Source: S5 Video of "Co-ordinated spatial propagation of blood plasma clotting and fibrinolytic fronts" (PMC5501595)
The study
The authors use an in vitro reaction-diffusion assay, in a thin unstirred layer of recalcified human blood plasma, to study how fibrin clot formation and fibrinolysis are organised in space and time when a plasminogen activator is present from the start.

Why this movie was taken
Most experiments trigger clotting with immobilized tissue factor (TF); here the trigger is a confluent monolayer of TF-bearing human fetal lung fibroblasts on a plastic film, a more physiological activator. The sample is platelet-free plasma supplemented with tissue plasminogen activator (TPA); the matching figure panel gives pooled plasma from healthy donors and 14 nmol/L TPA. There is no fluorescent label: a CCD camera records scattered light (625 nm). Fibrin clot appears white and liquid plasma black or dark grey; the signal is treated as relative fibrin concentration. Single view; the rectangle at the top is the insert carrying the activating surface. Recorded length 30 min; 1 s of video is 150 s of experiment (121 frames, so about 15 s apart). No scale bar or clock in the frames shown.

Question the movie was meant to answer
When clotting is triggered by fibroblasts in plasma containing TPA, where and when does the fibrin signal change?

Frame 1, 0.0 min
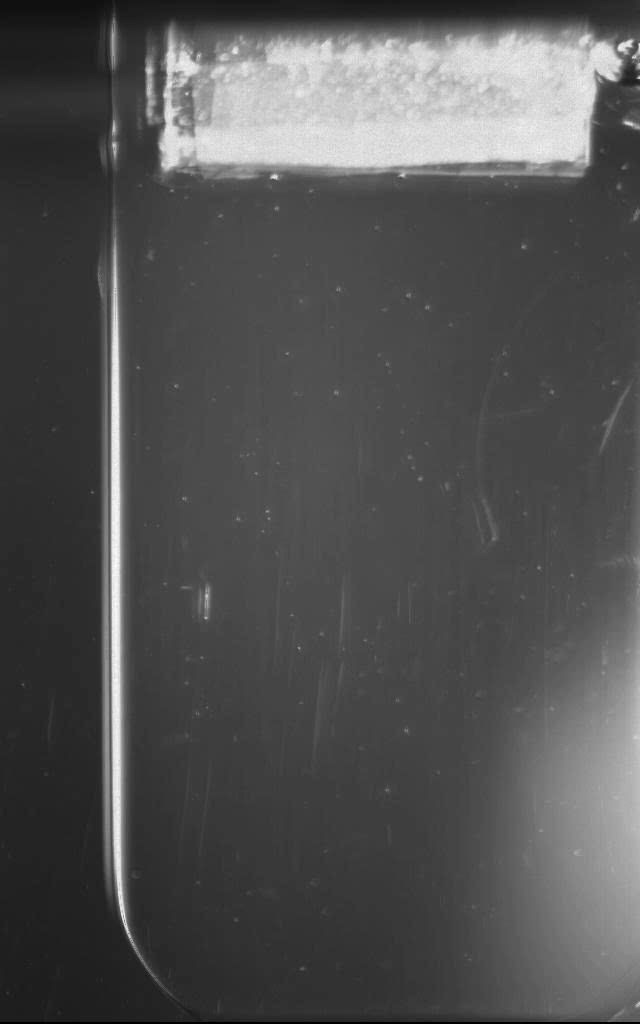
The plasma is still liquid: it scatters little light right up to the fibroblast-coated edge of the insert, so no fibrin network is detectable yet. The broad glow far from the cells, near the lower corner, is probably uneven illumination, since clotting should begin at the activating surface.

The fibroblasts carry tissue factor, which binds plasma factor VII/VIIa and activates factors X and IX at the monolayer. Factor Xa yields the first thrombin, which cleaves fibrinogen into monomers that polymerise into light-scattering fibres. From other work, a clot can grow well beyond the cells because factor IXa diffuses outward and thrombin feeds back on factors V, VIII and XI, while antithrombin and TFPI restrain the process. Recalcification supplies the calcium these reactions need, and with platelets removed, the clot has no platelet contribution.

TPA is already present throughout, but it is a poor plasminogen activator without fibrin. Fibrin binds both TPA and plasminogen, so new clot promotes formation of the plasmin that digests it, against PAI-1 and α2-antiplasmin. The experiment therefore sets a spreading, cell-triggered clotting reaction against lysis that depends on its product, and asks where and when each prevails. At this moment neither has visibly begun.

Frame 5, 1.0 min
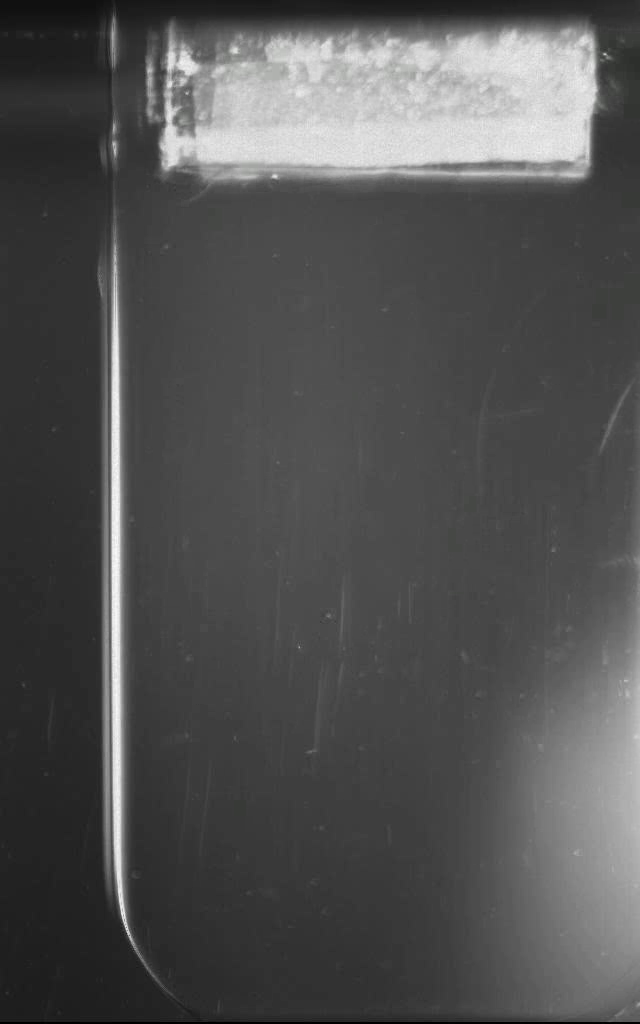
Fibrin is probably beginning to form at the fibroblast monolayer. The cell-coated edge hardly changes at first, but by 0.8 min and more clearly by 1.0 min it carries a brighter, slightly blurred rim along much of its length, while the plasma beyond stays dark. The rim is thin and lies against an already bright insert edge, so this onset is tentative until it widens.

A short lag followed by a surface-bound signal fits tissue factor/VIIa making enough factor Xa, and then thrombin, beside the cells to overcome local inhibitors. Polymerising fibrin scatters light only once its fibres thicken, so thrombin was probably active before the rim appeared. The true lag may be longer than a minute if contact preceded recording.

No lysis is visible. This first fibrin would nevertheless give TPA and plasminogen a shared binding surface, so plasmin formation could already be starting there. The distant glow has not changed, supporting uneven illumination rather than clot.

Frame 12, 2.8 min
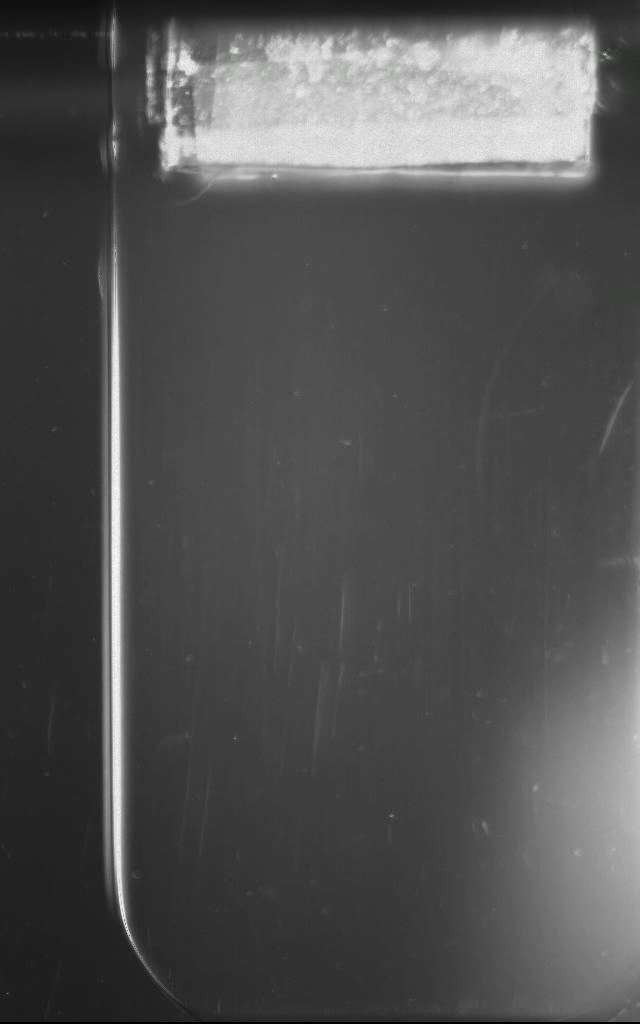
Fibrin is now accumulating at the fibroblast monolayer, which strengthens the tentative onset reported at 1.0 min. The thin rim gains a soft, brighter fringe that widens gradually into the plasma, is clear along most of the cell-bearing edge by 2.2 min, and curves round the corner of the insert by 2.8 min. Such gradual growth without a sudden jump fits thrombin generated beside the cells converting nearby fibrinogen, with fibres thickening as monomers add. Whether diffusing factor IXa and feedback through factor XI already contribute cannot be told from so narrow a layer.

A second, much fainter patch of scattering appears in the plasma beyond one end of the monolayer from about 1.5-2 min, separated from the rim by dark plasma. It is probably a small clot started away from the cells, although drifting out-of-focus material could look similar. Elsewhere the plasma remains liquid, and suspended particles keep drifting through it, which suggests slow residual flow.

No fibrin has been lost. Plasmin may be forming on the new fibres, but polymerisation currently outpaces any digestion.

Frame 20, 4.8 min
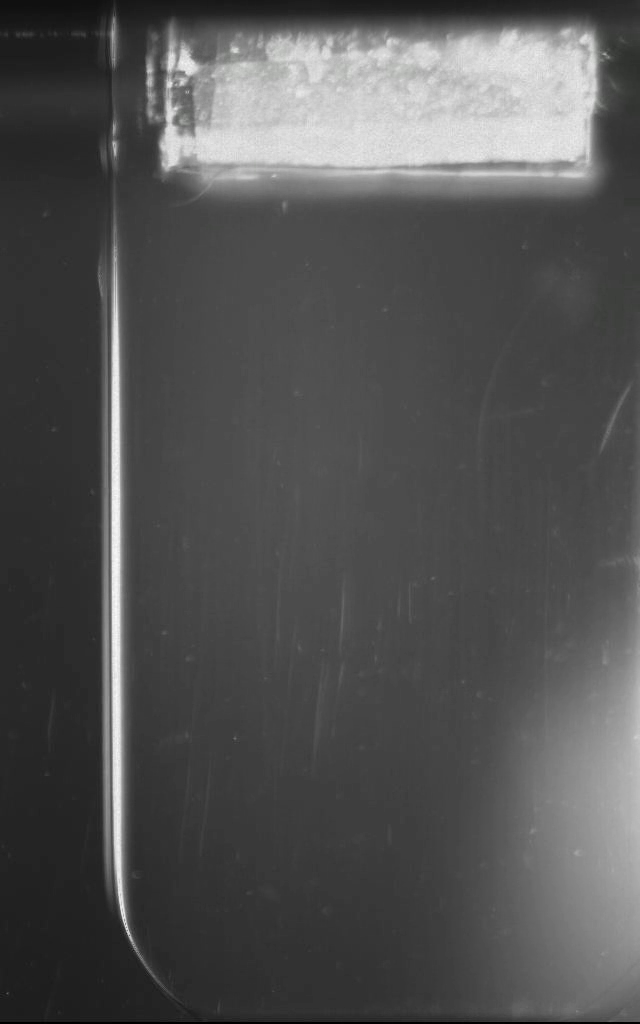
The fibrin layer is growing outward from the fibroblasts as a continuous front. The narrow fringe becomes a denser band, roughly twice as deep by 4.8 min, with a clearer outer edge; it advances steadily along the monolayer and thickens around the corner. New fibrin is therefore forming beyond the first layer, as thrombin, or factors Xa and IXa that can generate it, diffuse away from the tissue factor, while fibres behind the front probably thicken. The band is still shallow enough for diffusion from the cells to explain it, so thrombin feedback through factor XI need not yet be involved.

The separate patch beyond one end of the monolayer roughly doubles in scattering over this interval while staying in place, as expected for an isolated clot that is filling in. The plasma between it and the band stays liquid. One suspended particle drifts toward the cells at a nearly constant pace and reaches the band's outer margin by 4.8 min without obvious slowing, so residual flow could be carrying some clotting factors too.

The band shows no dimming or gap: any plasmin formed on it, promoted by TPA, is not yet causing net fibrin loss.

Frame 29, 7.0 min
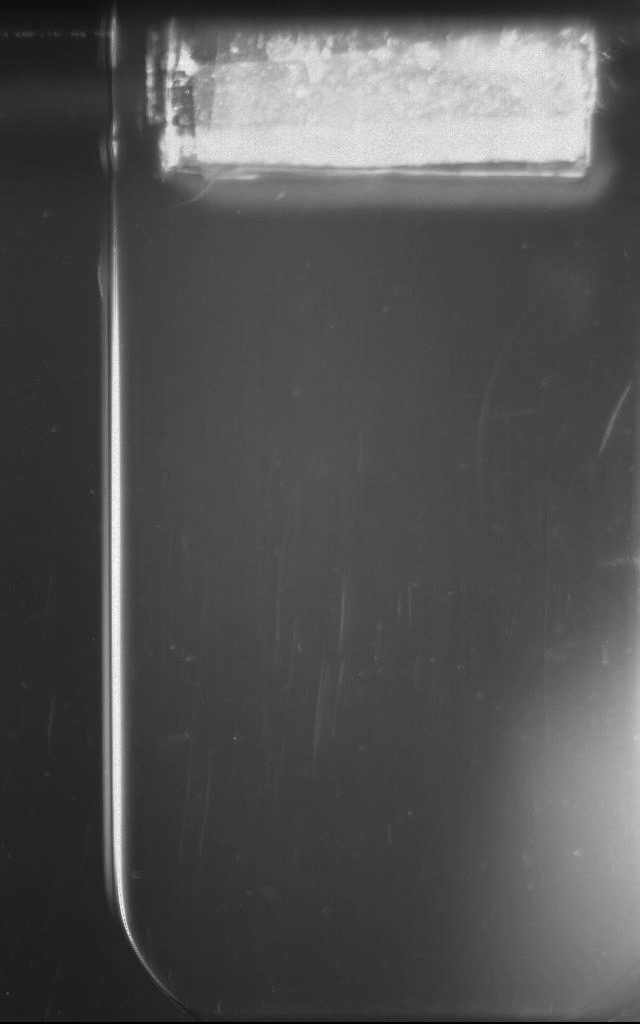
Fibrin formation is still advancing outward from the fibroblasts, but fibrin beside the monolayer now appears to be disappearing, the first sign of net lysis. The clot's outer edge moves farther into the plasma. From about 6 min its inner part grows dimmer, and by 7.0 min a paler margin round the insert's corner stands apart from the surface across a darker gap. The distant liquid plasma keeps its brightness, so a general illumination change is unlikely.

The isolated patch beyond the end of the monolayer stops brightening between about 5 and 6 min and is fading by 7.0 min. Two separate sites that began to scatter within a minute of each other thus lose signal at about the same time, which suits lysis timed by fibrin age.

Fibrin nearest the cells is the oldest in the band and has promoted plasmin formation longest, so plasmin probably overtakes α2-antiplasmin there first while thrombin still makes new fibrin at the front. Platelet-driven retraction is excluded, though a change in fibre structure could also reduce scattering, so lysis remains provisional until the gap widens.

The drifting particle stopped at the clot margin by 5.0 min and stayed there as the edge passed it, showing that the band is a gel that traps material.

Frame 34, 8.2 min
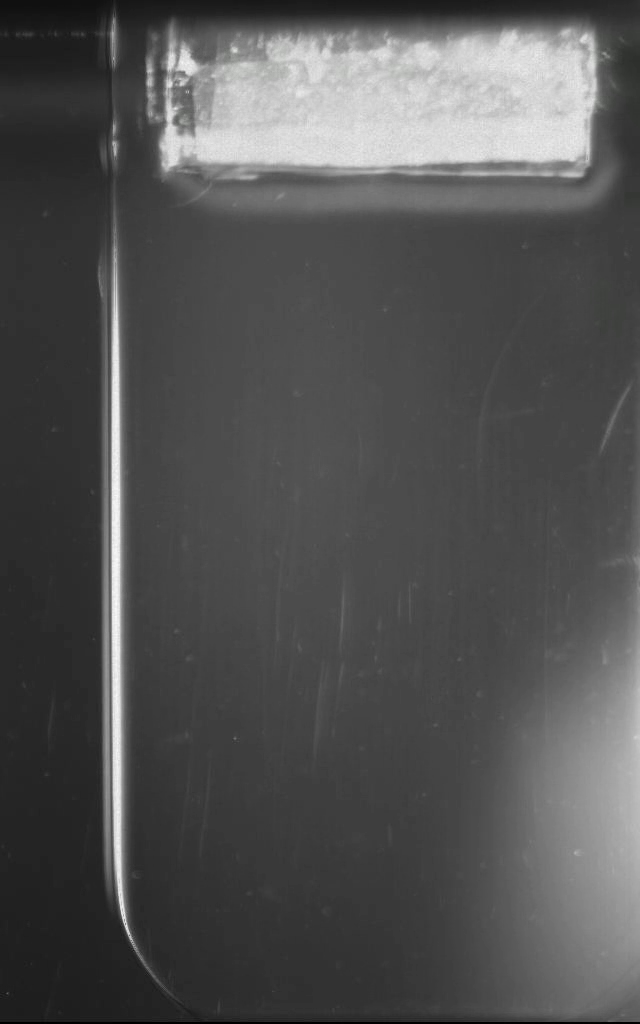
Lysis is now eating into the clot from the fibroblast side while coagulation still extends it outward, so fibrin becomes a band travelling away from the monolayer. The darker gap reported at the corner widens and by 8.0 min runs along most of the cell-bearing edge, approaching the darkness of liquid plasma, while the outer edge creeps only slightly farther. A fleck in the band, apparently the trapped particle, stays put as both boundaries shift, which argues against the gel simply detaching and sliding outward. This strengthens the provisional reading of lysis at 7.0 min.

The isolated patch in the plasma keeps fading and spreads out as it does so, losing about half its peak scattering by 8.2 min. If it was fibrin, it is being digested too, without any contact with the cells.

The loss follows fibrin age: the oldest fibres have had longest to assemble TPA and plasminogen, and plasmin's partial cuts expose lysine residues that bind more plasminogen. Newer fibrin ahead has probably not yet reached that point. The gap does not refill, perhaps because local fibrinogen is largely consumed, although thrombin near the cells may also have declined.

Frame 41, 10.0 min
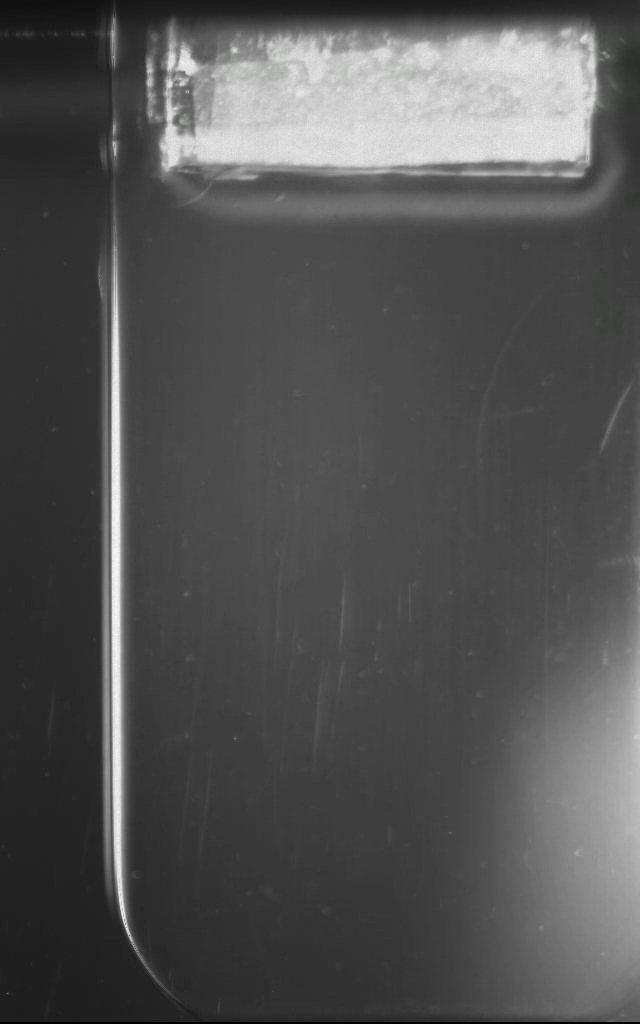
Lysis is advancing from the fibroblast side faster than new fibrin forms at the outer front, so the travelling clot band is narrowing. The dark gap deepens and widens steadily along the cell-bearing edge and round the corner, while the outer margin creeps only slightly farther into the plasma. The trapped fleck stays in place, but it now lies near the band's inner margin because the lysis front has moved toward it. That is further evidence that fibrin is being digested in place rather than sliding outward.

The lysis front probably follows clot age: each fibrin layer dissolves after a delay while TPA and plasminogen bind and plasmin builds up, with plasmin released from older layers perhaps shortening it. Slower outward growth could reflect thrombin being inhibited by antithrombin as it spreads, with too little feedback through factor XI to renew it. The cleared zone does not refill with fibrin, although the cells' tissue factor remains, consistent with depleted fibrinogen or declining thrombin there.

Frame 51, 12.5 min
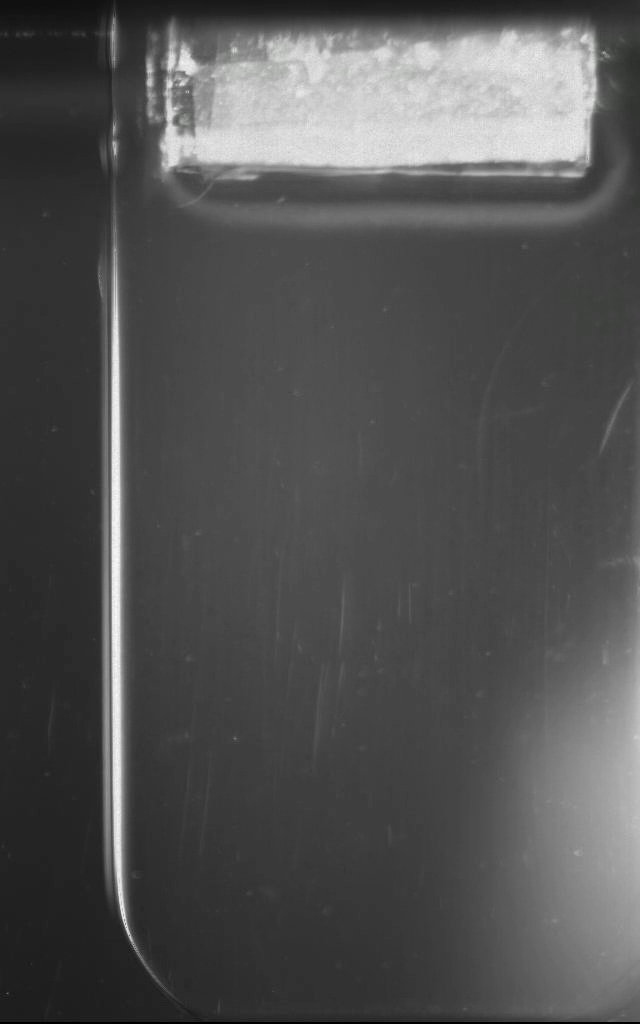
Clotting and lysis are both advancing outward, so the fibrin survives as a thin travelling band. Its outer edge moves farther into the plasma while its inner edge retreats from the fibroblasts by a slightly larger distance, both along the monolayer and round the corners. The clear narrowing reported at 10.0 min therefore continues more slowly. The band keeps most of its scattering facing the middle of the monolayer but fades by roughly a fifth toward one end and round the corner, so fibrin is not being replaced equally everywhere.

The trapped fleck holds its place as the lysis front passes and lies at the edge of the cleared zone by 12.0 min. It is still in the same spot at 12.5 min, so whatever holds it has not yet fully let go.

Beyond the band, another particle drifts steadily toward the cells, so the plasma there remains liquid. The front thus meets fresh fibrinogen and plasminogen, and each new layer probably lasts only until local plasmin builds up. Behind it, the cleared zone still does not reclot.

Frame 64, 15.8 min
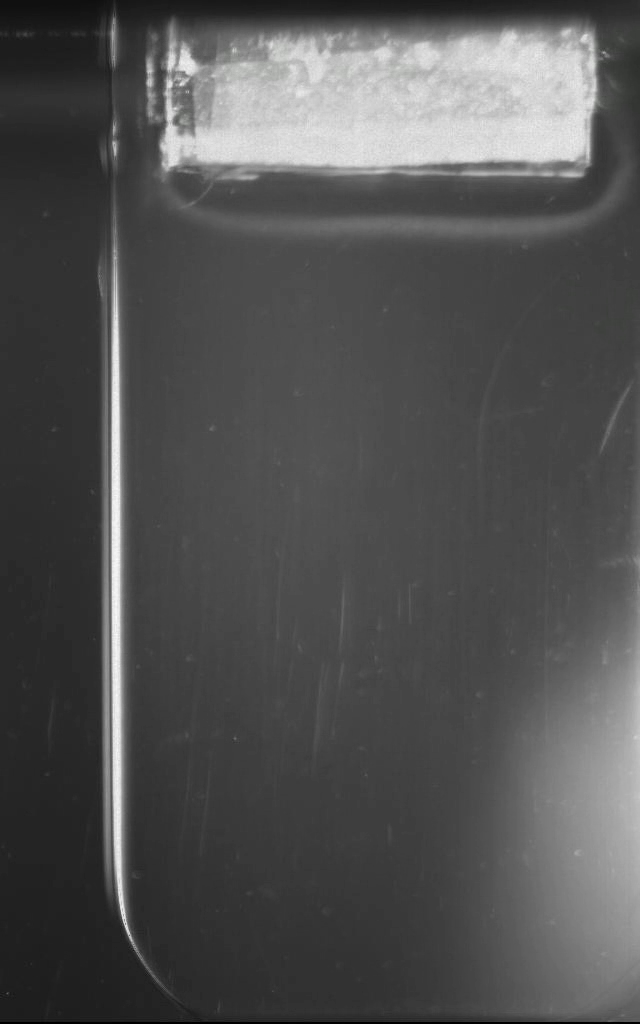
Lysis still follows the clotting front outward, so fibrin persists as a travelling band, but the band is weakening and still narrowing. Its outer edge advances a little farther from the fibroblasts while its inner edge retreats by more, widening the cleared zone. By 15.8 min the band is fainter than at 12.5 min, most clearly round the insert's corners, while the bulk plasma hardly changes. Less fibrin is therefore standing at any moment, probably because thrombin at the front is waning with distance and inhibition, or because plasmin reaches new fibres sooner; scattering cannot separate these.

The cleared zone behaves as liquid: the trapped fleck, fixed since 5.0 min, begins to turn at about 13.0 min, comes free and reaches the cell-bearing edge by 13.8-14.0 min. It was held while fibrin surrounded it and drifted only after the lysis front had passed, so plasmin has probably dissolved the mesh that held it. This supports true lysis over a mere change in fibre structure. The band's inner boundary also becomes slightly wavy, perhaps through local flow or uneven digestion. No fibrin re-forms beside the tissue factor-bearing cells, and the outer plasma shows no new clot.

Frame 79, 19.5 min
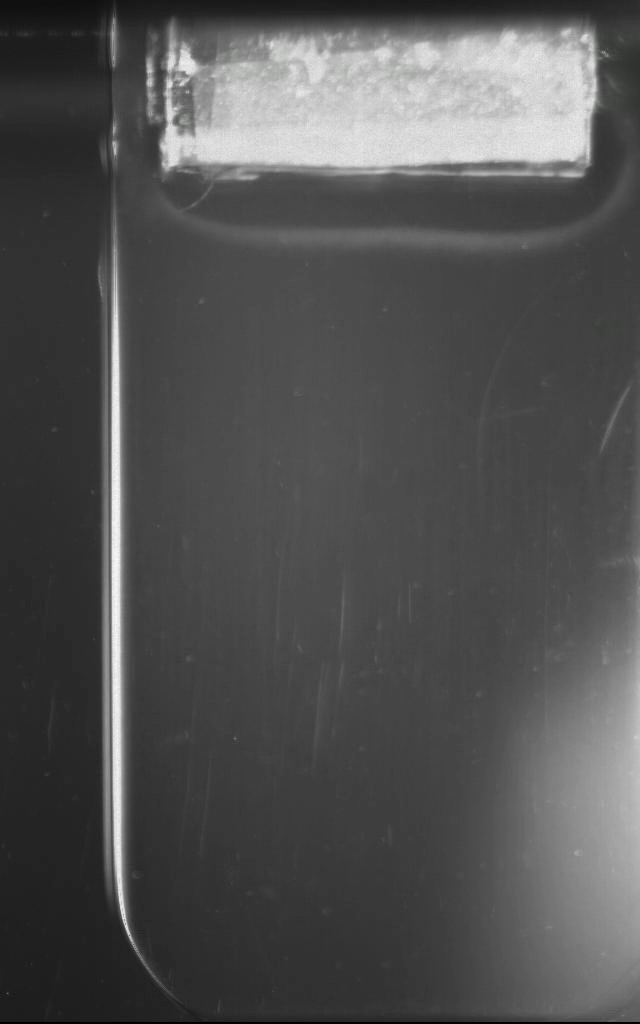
Clotting and lysis are still moving outward together at a nearly steady pace, so fibrin remains a travelling band well away from the fibroblasts. A stationary speck just beyond the clot at 15.8 min lies within the band by 19.5 min, confirming that the front itself has advanced; the inner edge follows, with little change in width.

Facing the flat monolayer, the band keeps much of its scattering, so the weakening noted at 15.8 min has not become collapse. It is faintest around the corners, probably because activated factors spread into a larger plasma area there.

The front does not obviously slow with distance, as simple diffusion from the cells would predict. This suggests that thrombin is partly renewed locally, perhaps through factor XI feedback, although IXa already released could also contribute. Behind it, the cleared zone has not reclotted, consistent with depleted fibrinogen or continuing plasmin activity, and the outer plasma shows no separate clot.

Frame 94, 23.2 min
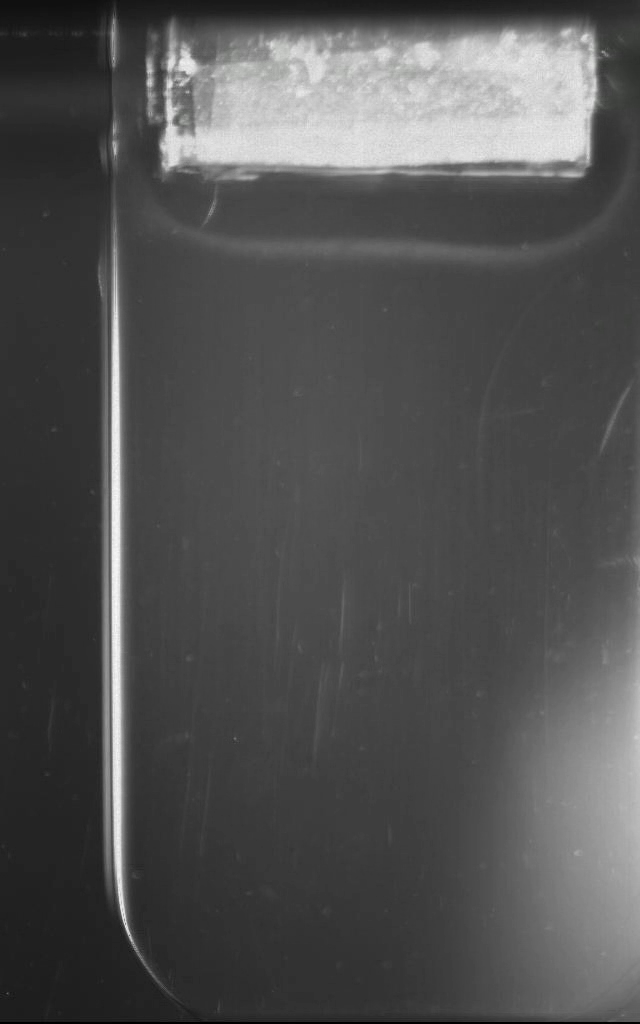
Lysis is still clearing fibrin as fast as the front adds it, so the clot remains a thin band moving away from the fibroblasts, now with somewhat less fibrin in it. Both margins advance, but the band scatters less than at 19.5 min, chiefly toward one end of the monolayer, and nearly merges with the plasma around the insert's corners. The speck engulfed by the front stays fixed while the band moves past it, so it now lies close to the lysis margin.

A thread attached near one corner of the insert offers another test of the gel. Its tip lay within the band at the start of this interval, and fibrin around it clears from about 20 min. The thread then creeps slightly and, from about 22 min, swings toward the cleared zone by 23.2 min. Plasmin has probably dissolved the mesh anchoring it. The test is not perfect, because the thread also kept still early on, before fibrin reached its tip.

Continued advance still suggests some local thrombin renewal, but the fading suggests it only partly offsets inhibition and dilution, or that plasmin now reaches new fibres sooner. The cleared zone does not reclot.

